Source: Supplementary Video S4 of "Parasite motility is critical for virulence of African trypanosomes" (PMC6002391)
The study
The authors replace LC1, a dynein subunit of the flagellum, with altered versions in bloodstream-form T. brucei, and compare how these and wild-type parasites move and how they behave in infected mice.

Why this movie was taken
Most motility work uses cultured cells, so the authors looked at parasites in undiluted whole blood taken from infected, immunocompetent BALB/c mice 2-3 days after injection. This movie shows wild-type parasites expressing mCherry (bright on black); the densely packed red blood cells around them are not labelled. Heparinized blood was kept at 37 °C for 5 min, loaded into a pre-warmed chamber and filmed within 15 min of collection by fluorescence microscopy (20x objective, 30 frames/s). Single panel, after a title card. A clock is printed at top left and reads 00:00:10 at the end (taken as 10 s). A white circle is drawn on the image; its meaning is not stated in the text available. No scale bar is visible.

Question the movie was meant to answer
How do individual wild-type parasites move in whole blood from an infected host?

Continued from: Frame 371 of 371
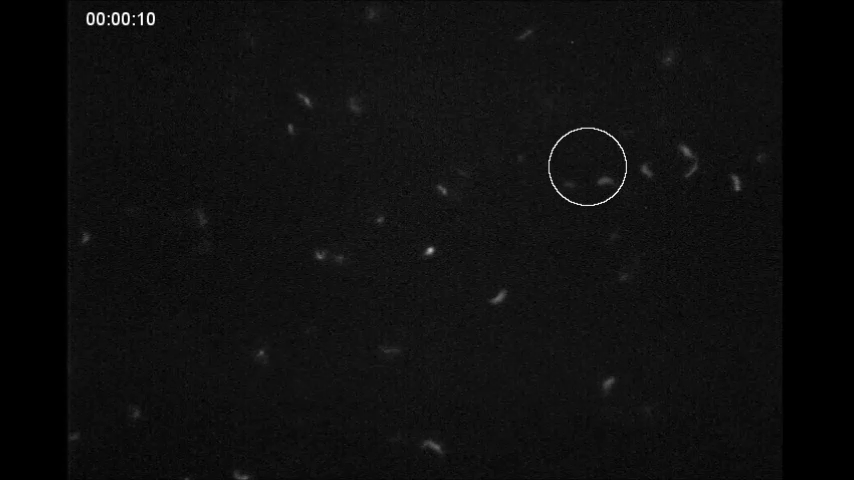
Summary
*T. brucei* swims with a flagellum attached along its body. In other work, dynein-driven waves running tip-to-base pull the cell forward, and reversed waves can back it up. Here mCherry shows only the body, so beating is inferred from rapid bending. Throughout the 10 s, neighbouring parasites bend and rotate out of step, often shrinking to bright spots, probably as they tip end-on. The circled cell moves inward from the circle's edge (0-4 s, with pauses), turns in place and slips back slightly (4-5 s), heads for the lower rim (about 6-7 s), stalls, slides the last step to the rim (about 8-8.5 s), then turns back and makes its fastest run, about 1.6 body lengths in 0.9 s (9-10 s). It ends about three apparent body lengths from its start. The far-edge cell, the one just outside the circle and a faint one below it also gain two and a half to three lengths, on different headings, while a bright mid-field cell ends where it began. The average drift of all tracked cells is about a tenth of the fastest cells' speed, so self-propulsion, not flow, explains the travel.

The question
Partly answered. Individual wild-type parasites bend and turn continually and travel in short, uneven runs, with pauses, new headings and some backing up. Frames 82-188 show the circled cell's inward course and its pauses; 188-229 its turning in place; 229-270 its new heading; 270-300 its stall; 303-333 its last step to the rim; 333-361 its run back out. Comparing frames 61, 137, 247 and 371 shows that some cells keep a slow net heading while others hardly move. The movie does not resolve waves, beat rate or red-cell contacts. It lacks a scale bar for absolute speed, and ten seconds in one focal plane misses travel in depth: at least one neighbour fades out of focus. It cannot say whether crowding slows these cells; in other work, obstacles spaced like blood cells speed *T. brucei* up (PMC3499580).

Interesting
First, two close pairs, one beside the circle and one mid-field, stay together for the whole 10 s while their partners bend separately. They could be late-dividing daughters, which stay joined at their posterior ends (PMC1579245), or cells in contact. Near the lower edge, two clearly separate cells meet and overlap at about 6 s, so contact alone does not show division. DNA and flagellar labels with longer imaging would tell.

Second, persistent travellers coexist with cells writhing in place. This could reflect local trapping, attachment to the chamber, differences between cells, or the alternation of runs and tumbling known in mouse blood (PMC4752354). The contrast is clear, its cause unknown. Labelling red cells, diluting the blood with plasma, and tracking the same parasites in three dimensions would separate these.

Third, the circled cell leaves the rim at about 9 s, while an arrow points to it. Its body never shortens to end-on and its axis turns only about 45 degrees as it starts back, so the formerly trailing end probably leads. That suggests reversed swimming; I am moderately sure of the reversed travel, less of its cause, since a pivot or recoil could start it. Imaging a flagellar label at several hundred frames/s, with a marker for one cell end, would show wave direction and which end leads.

